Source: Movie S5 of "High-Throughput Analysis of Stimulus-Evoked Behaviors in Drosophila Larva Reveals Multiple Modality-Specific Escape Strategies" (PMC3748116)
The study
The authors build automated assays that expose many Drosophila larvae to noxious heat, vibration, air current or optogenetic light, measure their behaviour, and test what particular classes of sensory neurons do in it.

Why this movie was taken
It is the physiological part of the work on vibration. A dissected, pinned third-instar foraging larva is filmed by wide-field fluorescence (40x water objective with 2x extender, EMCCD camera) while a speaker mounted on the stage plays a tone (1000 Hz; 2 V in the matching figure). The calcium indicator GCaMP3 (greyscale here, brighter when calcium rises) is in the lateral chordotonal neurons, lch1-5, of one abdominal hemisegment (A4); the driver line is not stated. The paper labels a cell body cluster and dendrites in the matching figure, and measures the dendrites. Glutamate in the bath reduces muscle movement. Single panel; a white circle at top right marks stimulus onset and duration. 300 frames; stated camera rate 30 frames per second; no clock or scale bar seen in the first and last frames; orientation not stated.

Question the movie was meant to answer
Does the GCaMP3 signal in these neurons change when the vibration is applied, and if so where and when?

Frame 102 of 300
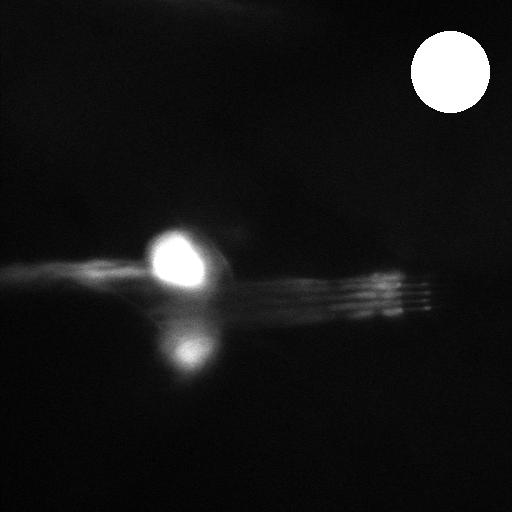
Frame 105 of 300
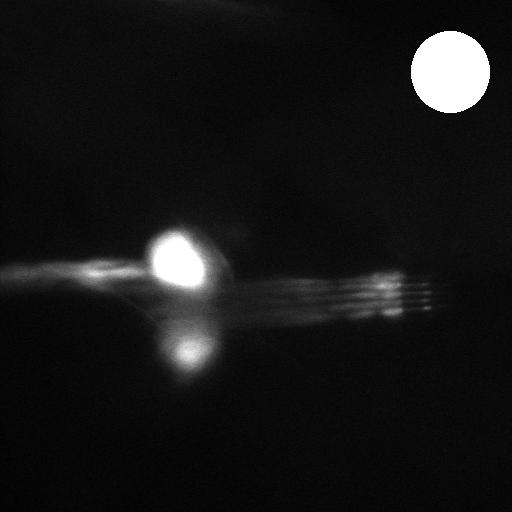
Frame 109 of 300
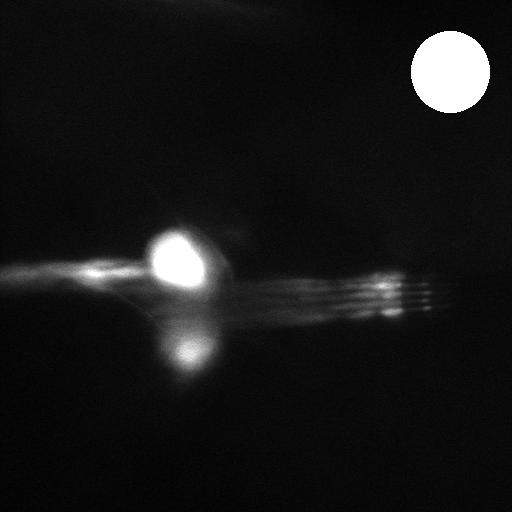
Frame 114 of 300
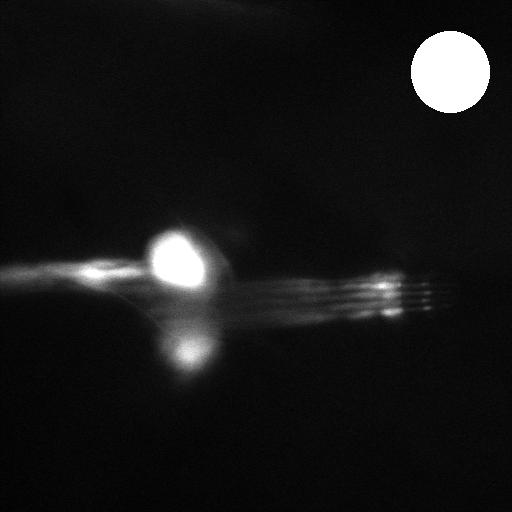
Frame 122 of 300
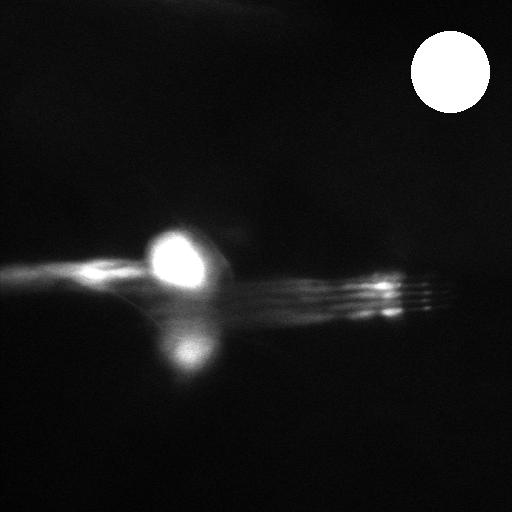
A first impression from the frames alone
The inner segment fills from both ends, its middle last, and the wave of filling moves from the ciliary side back toward the soma. Seen: the rim of the band next to the cilia and the shafts nearer the somata brighten first. The soma-side swellings lag by roughly 0.3-0.5 s at the stated rate, then gain fastest around frames 114-122 and are prominent by frame 137. Inference: two calcium sources meet, one entering at the ciliary base and one probably carried by spikes in the dendrite, or the swellings buffer strongly (for example through mitochondria or endoplasmic reticulum). Sodium channels do occur in these dendrites (PMC10316460). This would make the dendrite more than a passive link between cilium and soma, and the paper's averaged dendrite measurement would blend two signals.

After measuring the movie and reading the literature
Dendrite middle lights up after both its neighbours
When vibration starts in this one larva, calcium rises almost at once in the sensory cilium and its base, and in two of four responding dendrites also in a separate patch nearer the cell body, while the swollen stretch just inside the cilium base fills about half a second later.

Chordotonal neurons carry one sensory cilium at the tip of a dendrite. Vibration opens channels in the cilium and spikes leave along the axon. Does calcium follow one wave inward from the cilium, or have more than one origin?

The late middle is real. In all four responding dendrites the cilium reaches half-maximum within 1-2 frames of onset and its base in 3-6, while the swelling just inside needs 18-26. Farther toward the soma the shaft reaches half-maximum 5-15 frames before the swelling. Motion, blur and saturation do not explain this, and the order survives local background subtraction in the three dendrites where that works.

The early shaft patch is narrower than the first reading suggests. An early difference image shows it, with a dark gap before the cilium base, in two dendrites. Local subtraction confirms it there (d2 z 16.7, d5 z 23.4) and fails to show it in d3 and d4, where light from the neighbours may account for the raw signal. 'Two sources' therefore stands on 2 of 4 dendrites in one larva.

For those two, the claim is firm as a statement about calcium. Simulated spread from the cilium base reaches the shaft about a second too late and far too weakly. The axon bundle also rises while the swelling is almost dark, which suggests the message crosses it as voltage; the axons are not resolved singly. What opens the shaft entry is untested: spikes, in either direction, or a spreading receptor potential would look alike.

The swelling needs no special buffering to be late. Spread from its ends fits it (R2 0.968-0.995) better than a local leaky source does in four of four dendrites. But spread from the cilium base alone fits nearly as well, so the shaft need not help fill it, the fitted diffusion is fast, and d3 rises later than the model. Buffering or delayed release remain possible. 'A wave toward the soma' describes only the ciliary side.

The tone seems to end near frame 140, not when the circle disappears: traces break at 138.5-142 and the published bar lasts about 1.3 s.

The paper shows the same larva at one time point and plots one average per dendrite; its Discussion treats neurons as wholes. The nearest work places sodium channels at both ends of these neurons and records dendritic and axonal spikes in locust. I found no report of this order of calcium rise, but two directly relevant imaging papers are unread. Effective spike block and more larvae would decide.

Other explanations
1. Strong buffering or uptake (mitochondria, ER) in the swelling with entry everywhere. For: slow rise, late peak, slow decay; D needed by plain diffusion is high. Against: diffusion fits without it. Not excluded, 0.25. 
2. Delayed store release in the swelling. For: d3 accelerates late (slopes 0.007, 0.018, 0.027, 0.031) and diffusion is too early there. Against: no jump. 0.1. 
3. Scatter making the shaft look early. Cannot be excluded in d3 and d4; rejected in d2 and d5. 
4. Shaft patch is another neurite overlapping d2 and d5. Against: the patches lie on both axes. 0.1. 
5. Saturation or display scaling. Against: in d2 the middle has larger dF/F0 than the shaft (1.62 against 1.27) and is still later. 0.03. 
6. Movement or focus. Sub-pixel and corrected, sharpness flat. 0.03.
7. One synchronous time course, or a single cilium-to-soma wave. Excluded in d2 and d5.

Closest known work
Nearest opened: PMC10316460 (passages). Same: larval lch5; Para sodium channel in distal dendrite/ciliary dilation and proximal axon, proposed dendritic spike site, cites apical and basal dendritic spikes in locust. Differs: localisation; its GCaMP7 plus TTX trial gave no reliable block or separation of axon from dendrite. 
PMC5895997 (passages): locust dendritic spikes trigger axonal spikes, both TTX-sensitive; electrical, no calcium map in the passages read. 
PMC11418168 (passages): lch5 spikes; cites others' calcium imaging. 
PMC5548486 (passages): CIRL and cAMP in lch5 dendrite and cilium. 
Left as new: the order of calcium rise along the dendrite (base, then shaft patch in 2 of 4, middle last in 4 of 4). 
Unread: Zhang et al. 2013 (tried under the recalled id PMC3746866, not in the open collection) and Ohyama 2015, both lch imaging; the novelty verdict depends on them.

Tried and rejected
Single synchronous course and single cilium-to-soma wave: rejected by timing profile and by rim-only simulation of the shaft. Early shaft patch in d3 and d4: not established after local subtraction, dropped. Local leaky source for the middle: fits worse than diffusion in 4 of 4. Need for both ends to fill the middle: not established, rim-only fits nearly as well. Soma-carried source: not favoured, dendrite nearer the soma later than the shaft in the 3 traced; cell bodies largely saturated. Motion, blur, saturation: rejected. Circle as full tone duration: doubtful.

